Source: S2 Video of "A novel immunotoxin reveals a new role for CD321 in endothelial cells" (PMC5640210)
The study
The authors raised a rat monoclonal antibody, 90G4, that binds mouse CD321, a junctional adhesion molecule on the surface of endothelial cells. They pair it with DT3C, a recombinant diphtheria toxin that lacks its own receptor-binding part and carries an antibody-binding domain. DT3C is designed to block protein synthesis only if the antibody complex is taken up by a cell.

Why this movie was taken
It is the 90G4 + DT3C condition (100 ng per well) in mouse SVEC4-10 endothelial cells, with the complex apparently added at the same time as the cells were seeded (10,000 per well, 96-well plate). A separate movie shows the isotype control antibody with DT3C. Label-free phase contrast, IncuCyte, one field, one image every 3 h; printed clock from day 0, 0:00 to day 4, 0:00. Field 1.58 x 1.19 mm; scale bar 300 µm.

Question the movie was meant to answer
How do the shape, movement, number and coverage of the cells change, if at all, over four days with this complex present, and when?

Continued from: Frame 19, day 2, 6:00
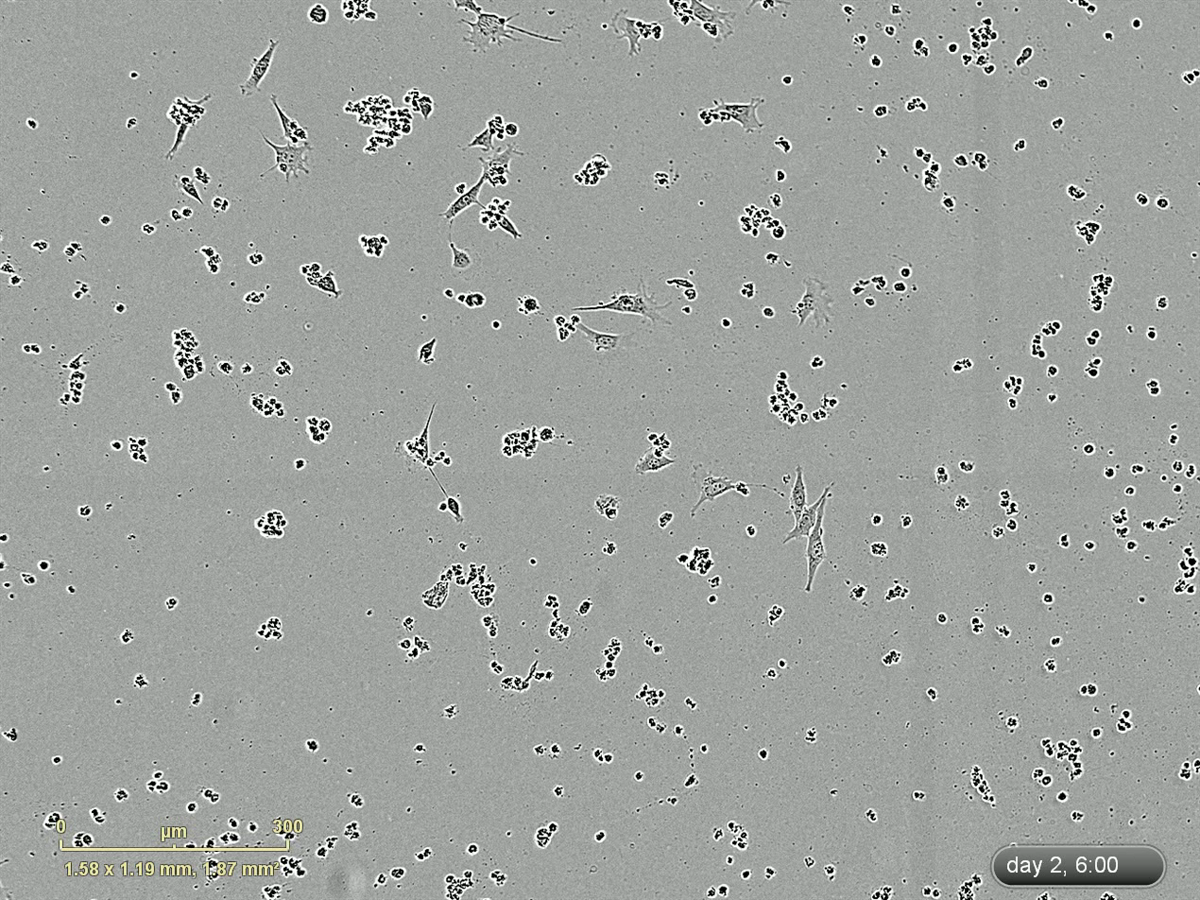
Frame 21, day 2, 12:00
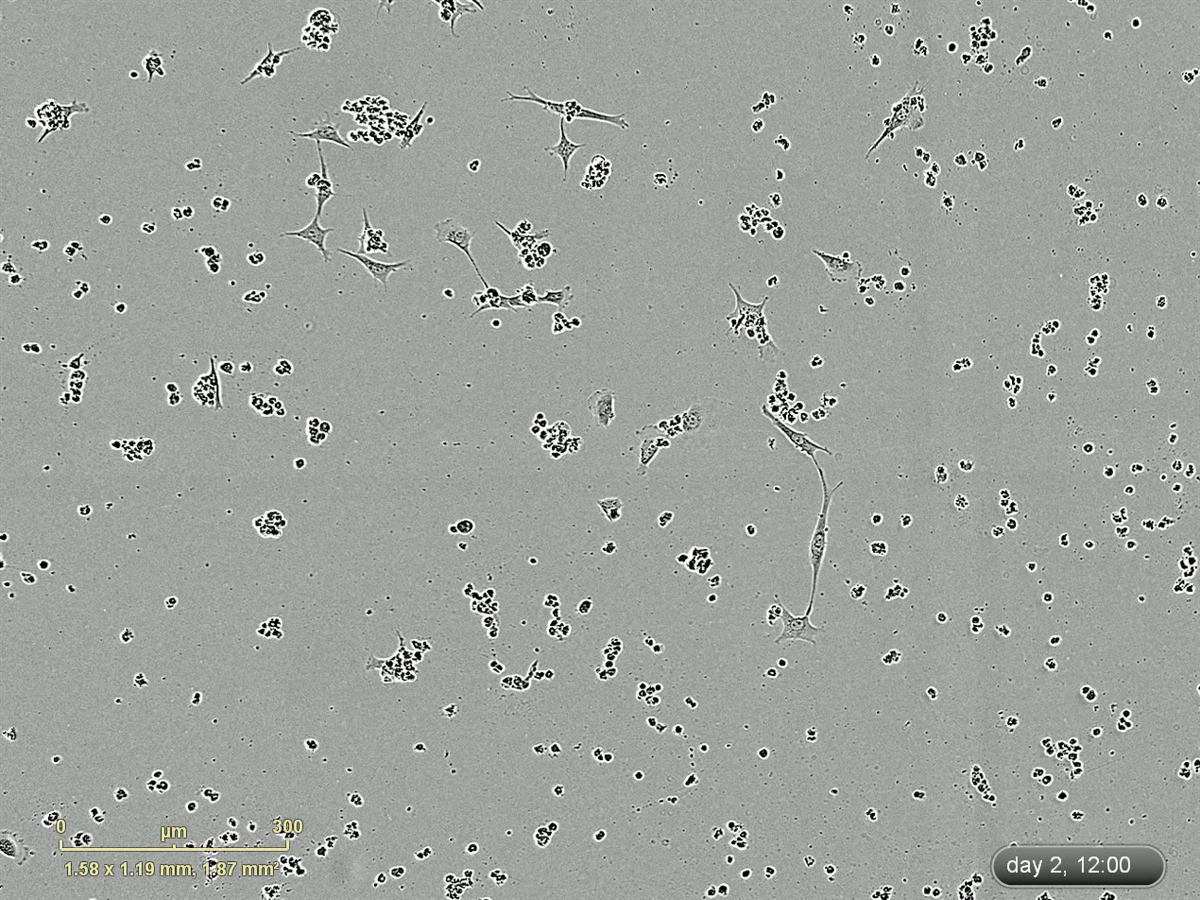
The surviving SVEC4-10 population is holding steady, perhaps rising slightly, because its motile cells now die rarely. I see one candidate loss: a spindle above the debris pile below and left of centre at 9:00 gives way by 12:00 to a rounded body with a small one attached. That could be death or mitotic rounding.

The group below and right of centre supports the idea that its cells are viable. Three stay spread and by 12:00 link end to end by long, thin processes, while the fourth has probably crawled off. Survivors are also re-entering the right-hand side, where one spread cell reaches existing debris near the top.

Crawling cells still rearrange the dead: part of the pile below centre now lies about 100 µm away with a spread cell, which again suggests adhesion and pulling. These cells probably retain enough translation to sustain motility, through low uptake or lost toxin activity. Edge crossing could still explain a small gain, and coverage remains very low.

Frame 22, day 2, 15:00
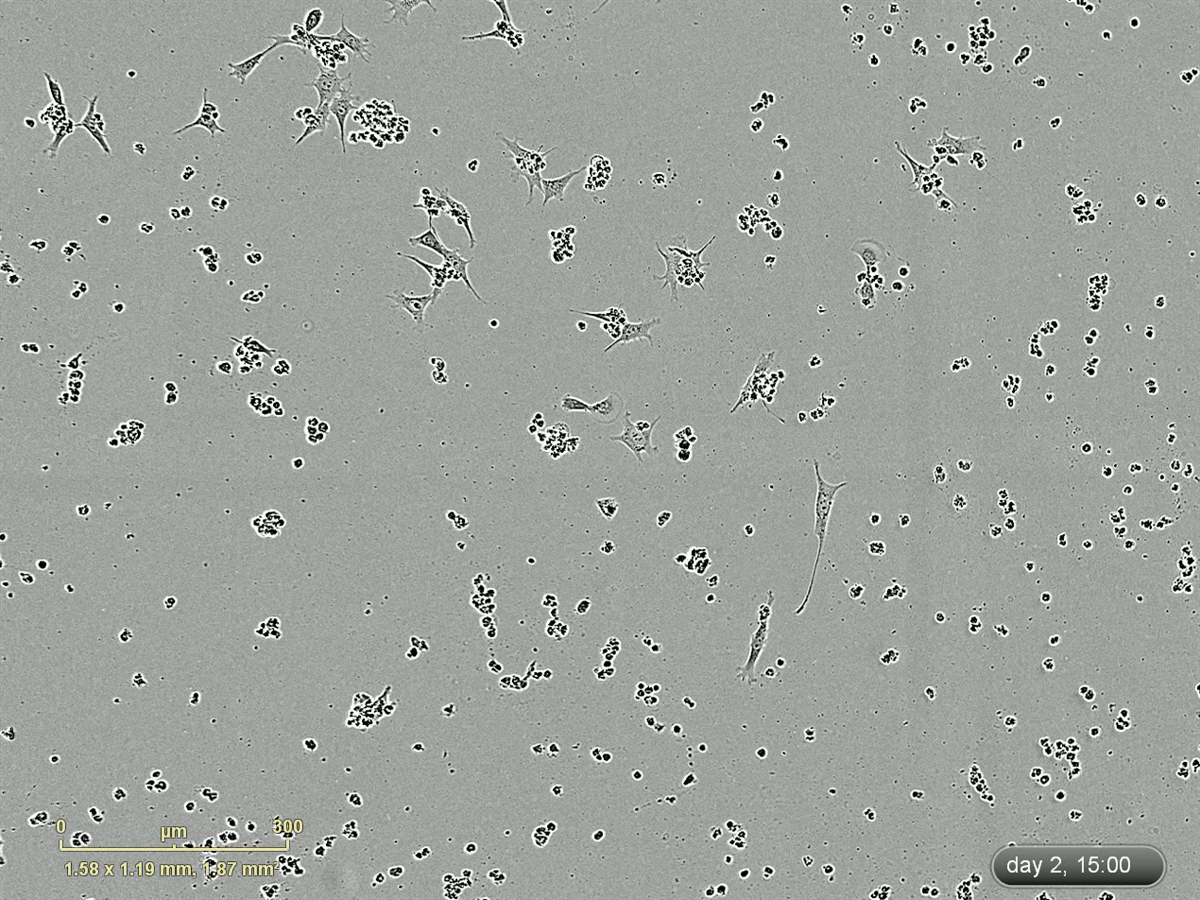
The surviving SVEC4-10 cells are holding, and probably gaining slightly, as they gather into loose groups around dead clusters in the upper left and left of centre. Two spread cells lie at upper-right debris where I saw one at 12:00, and one debris-laden cell near the left edge has become a small group. Division could explain either, but so could arrivals. Two centre cells joined by a narrow waist resemble late daughters, yet three cells were already nearby, so contact between neighbours is as likely.

Death continues at a low rate. The rounded body below and left of centre has broken into smaller bodies, so its 12:00 rounding was probably dying rather than mitotic.

The three-cell chain has separated. One cell keeps a long process of about 100 µm, probably a trailing rear, so the links were not lasting junctions. This vigorous movement suggests that the survivors still make enough protein, through low uptake or declining toxin action, though coverage remains very low.

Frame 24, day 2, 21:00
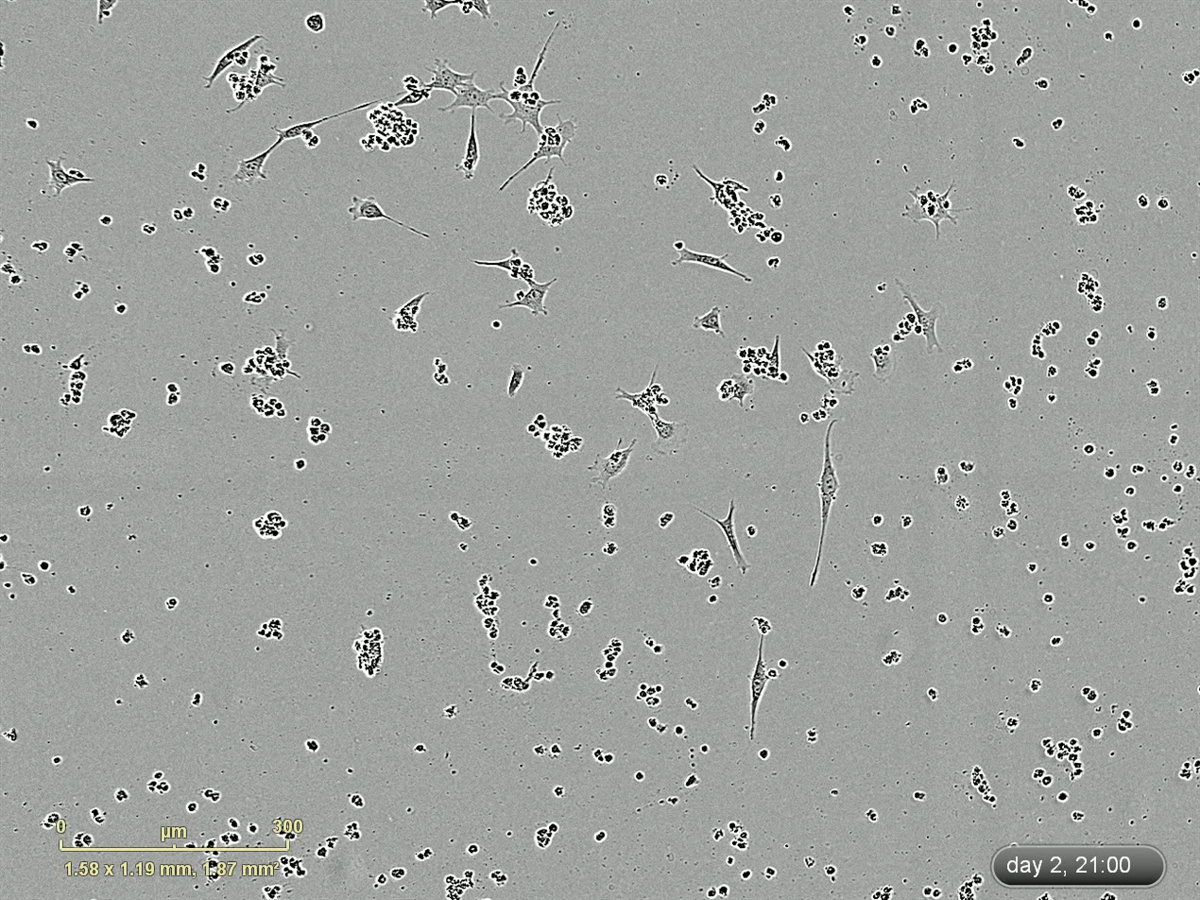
The surviving SVEC4-10 cells have stopped losing ground and are dispersing, with a slightly larger central population. I find no spread cell clearly collapsing. The waisted pair at the centre has parted, leaving one small, compact spindle nearby, and new spread cells occupy bare substrate below it. That fits late daughters or simple separation, and I cannot trace both partners. A compact cell near the top edge is round at 18:00 and 21:00, and a similar round body has kept that spot, with little spreading, for most of the day. That is far too long for ordinary mitosis, so it is more likely poorly attached, arrested or dying.

The long cell on the lower right supports my lagging-rear idea: its front creeps forward about 50 µm, while the tail follows mainly after 18:00.

A debris pile on the lower left moves about 110 µm, then part of the way back. A living cell probably hides beneath it, so counts of visible cells miss some survivors. Motility on this scale probably requires ongoing translation. Coverage is still very low, and edge crossing could explain the gain.

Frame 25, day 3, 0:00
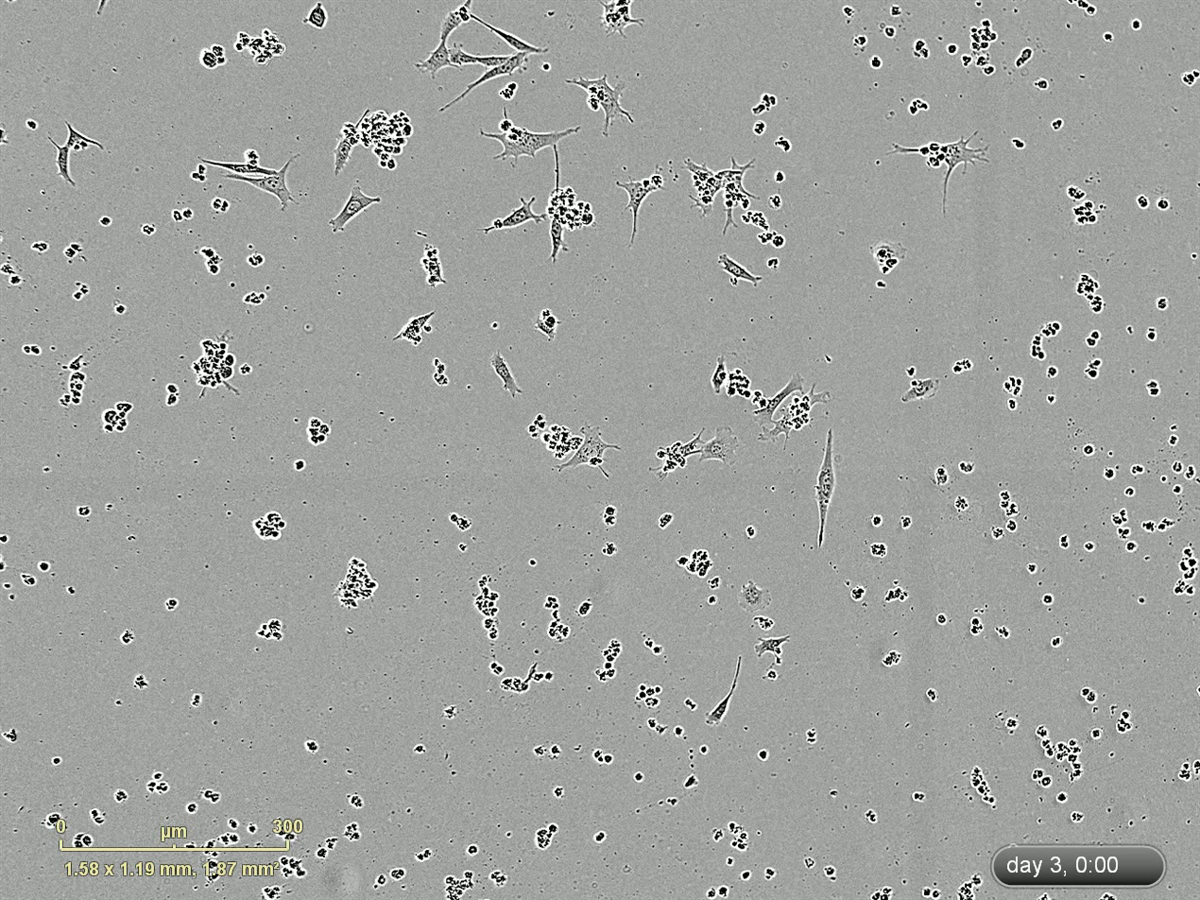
The surviving SVEC4-10 cells are holding and probably gaining slightly, with the best sign of division in this interval below and right of the centre. Two cells there, well away from the edges, are now three. The long spindle gives way to two smaller cells, which suggests mitosis between images, although a cell hidden under debris could have emerged. Division this late would imply that these cells make enough protein to cycle, through low toxin uptake or fading toxin action.

The compact central spindle lengthens and gains pointed ends, so it is viable. The long cell shortens from about 220 to 160 µm, mainly by pulling in its tail. The lower-left pile moves another 90 µm or so, strengthening the case for a living cell beneath it.

The long-rounded cell near the top edge has become angular, which favours a living, poorly spread cell over a dead body. A granular, shrunken body near the centre may be a new death or a debris-laden cell. Coverage remains very low.

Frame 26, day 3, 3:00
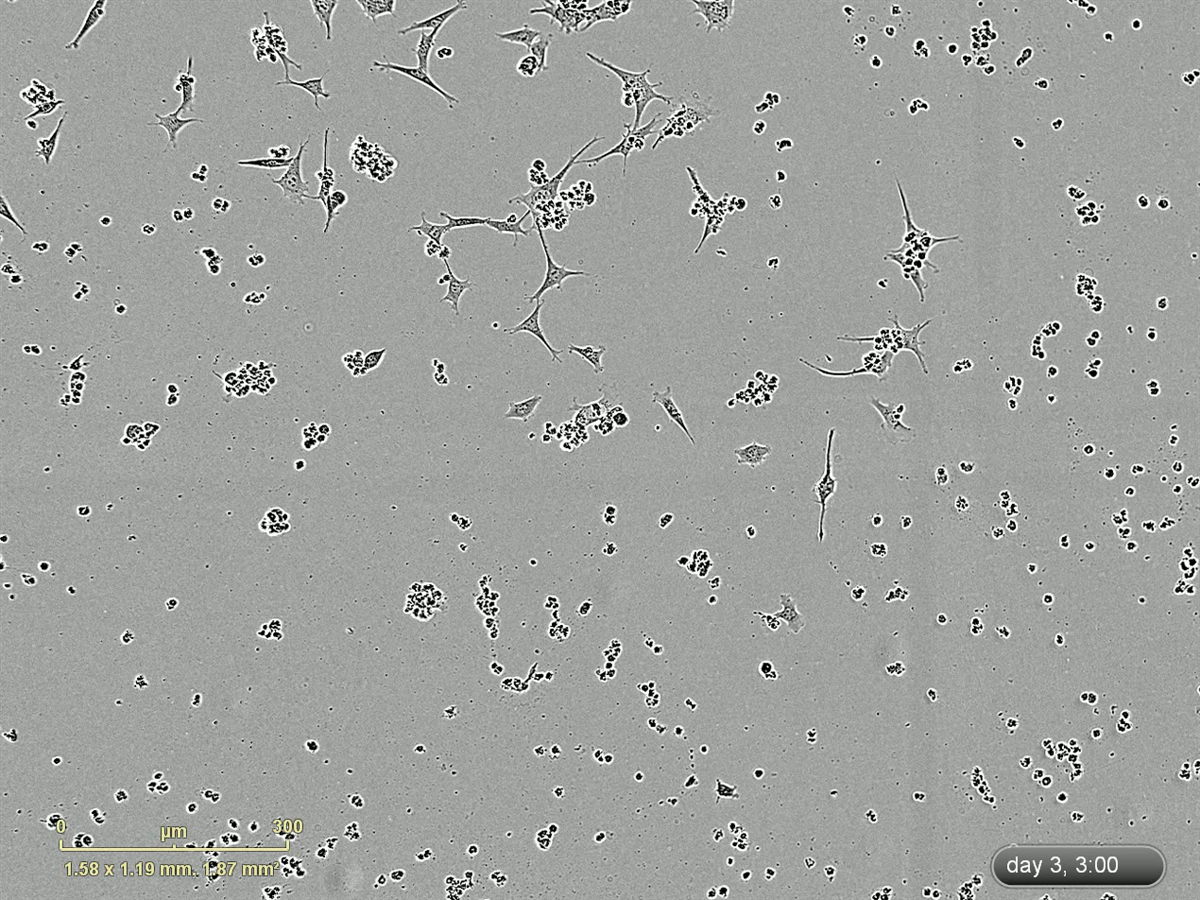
The surviving SVEC4-10 population appears to be rising, through some mix of division and migration. Much of the gain lies along the upper edge, where cells can simply enter, and I see no unambiguous mitosis. In the upper centre, cells now touch by thin processes in a loose branching chain, probably transient contacts like the earlier one.

Motility is strong. The debris-laden cell on the upper right has probably moved about 130 µm with its load, and the cells right of centre have left most of a dead pile behind. A likely match lies farther right, with a long process trailing back toward that pile. The granular body near the centre has gone without leaving a clump, so it was more likely a debris-laden living cell than a death. The lower-left pile shifts again by about 90 µm.

Loss continues in the lower field: the tailed spindle is gone, with a small dense body about 120 µm away, and a new round body below a spread cell could be dying or mitotic. Most survivors probably still translate, but coverage remains very low.

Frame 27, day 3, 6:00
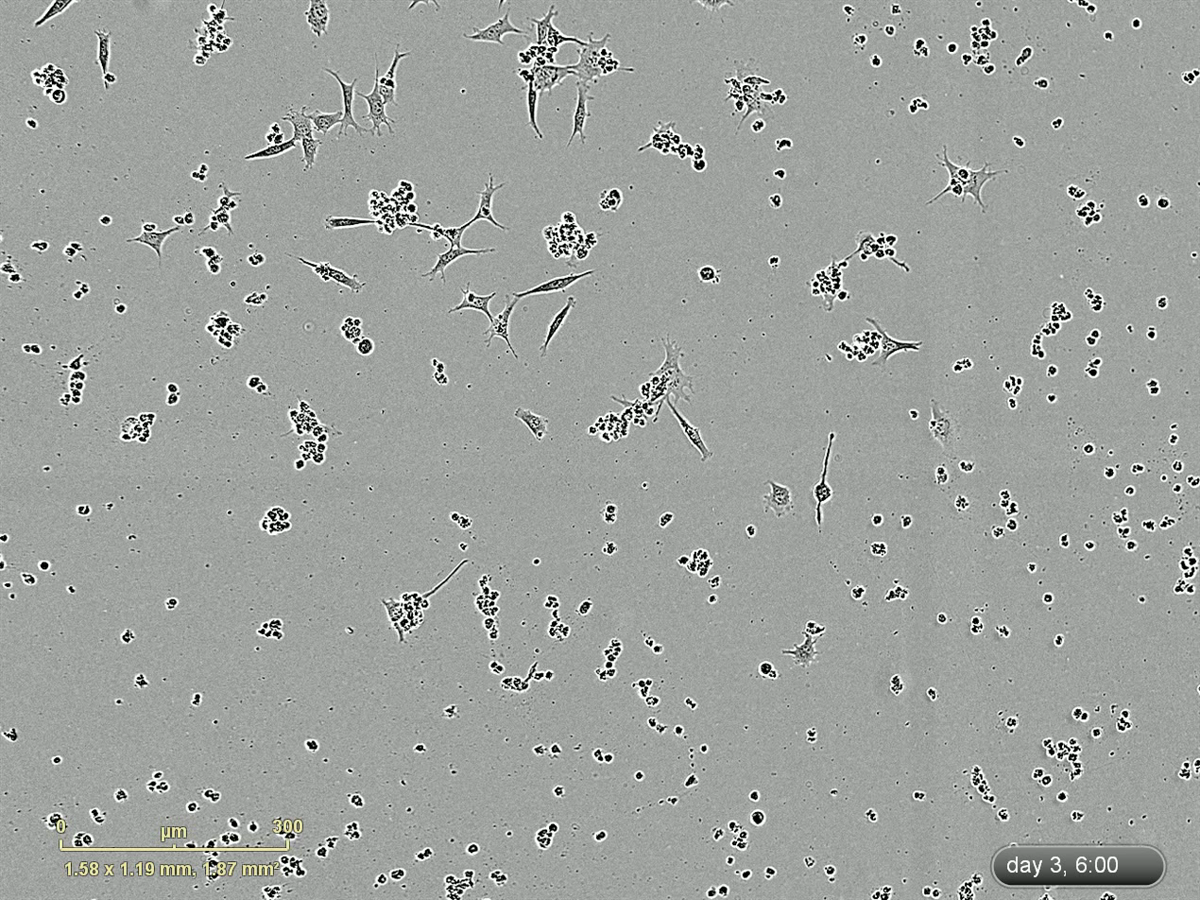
The surviving SVEC4-10 cells roughly hold their number while their contacts turn over quickly. The central chain breaks into smaller linked groups, with about eight cells before and after, and several cells now touch in a cluster near the top left. This supports transient contacts rather than a forming monolayer.

Living cells under the dead are now clearer. The compact pile below and left of centre has opened into a spread cell with a process of about 75 µm. The pile I said was left behind right of centre has also gone from its place, so it probably still covered a motile cell. Visible counts therefore miss survivors, and some apparent gains could be emergence, not division.

The round body in the lower field has not divided, which favours dying over mitosis. The small spindle beside a left-hand clump gives way to a round body that could be either. Survivors probably still translate, but the bare substrate is not being filled.

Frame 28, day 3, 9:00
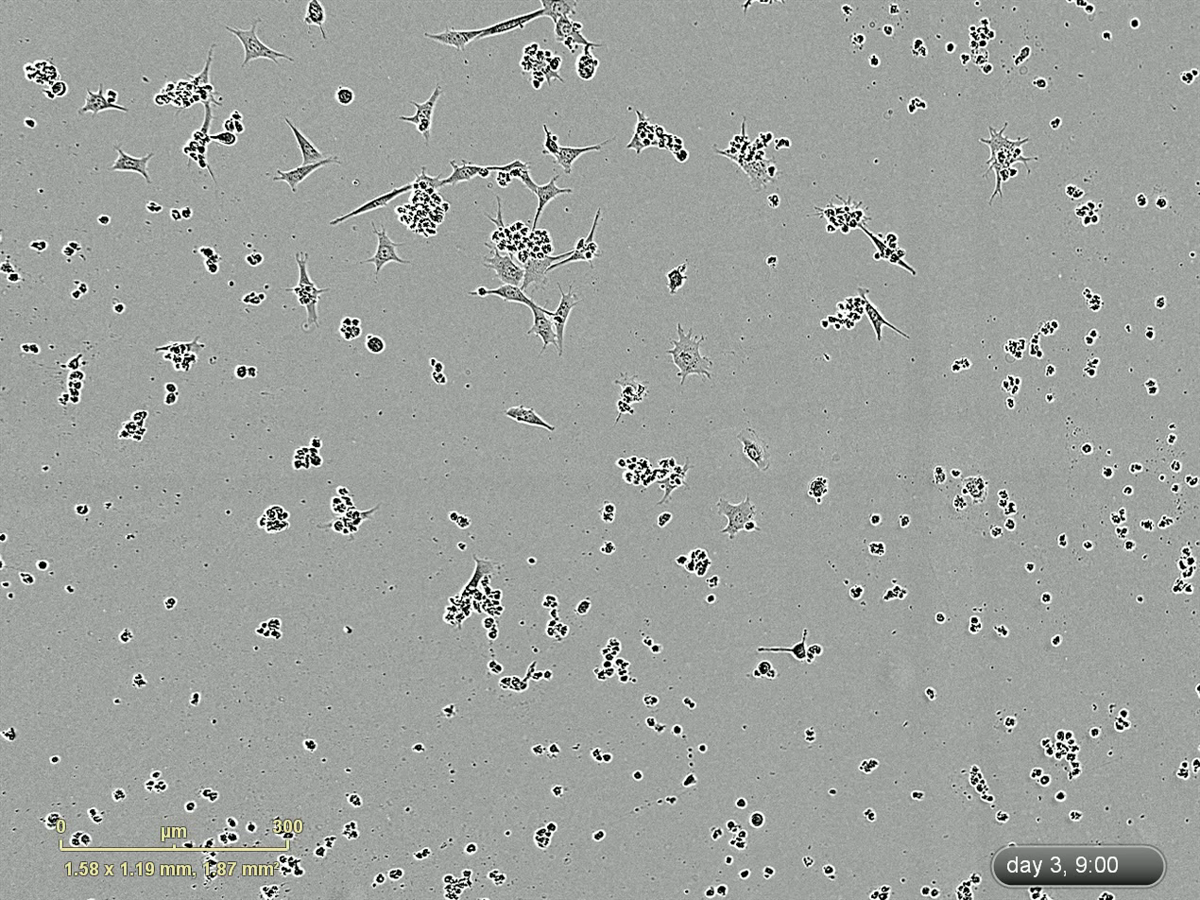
The surviving SVEC4-10 cells draw together in the upper centre while scattered cells farther out still die. Around a dozen now lie near two debris piles, up from about eight, in a new chain and a tighter cluster. Migration is probably the main source: the linked group to the upper left has dispersed, and the right-hand central pile, compact at 6:00, has shifted about 60 µm and now sits among broad cells, so some may have emerged from beneath it. Division remains possible but is not seen.

The long-tailed spindle right of centre gives way to a dense, granular body in almost the same spot, fitting late retraction and apoptosis. The spiky lower-right cell contracts to a small body with one long process, possibly the start of the same failure. The round body beside the left-hand clump shows no daughters after 3 h, which disfavours ordinary mitosis; another round cell above it is unresolved. Toxicity probably still claims a few cells, and coverage stays very low.

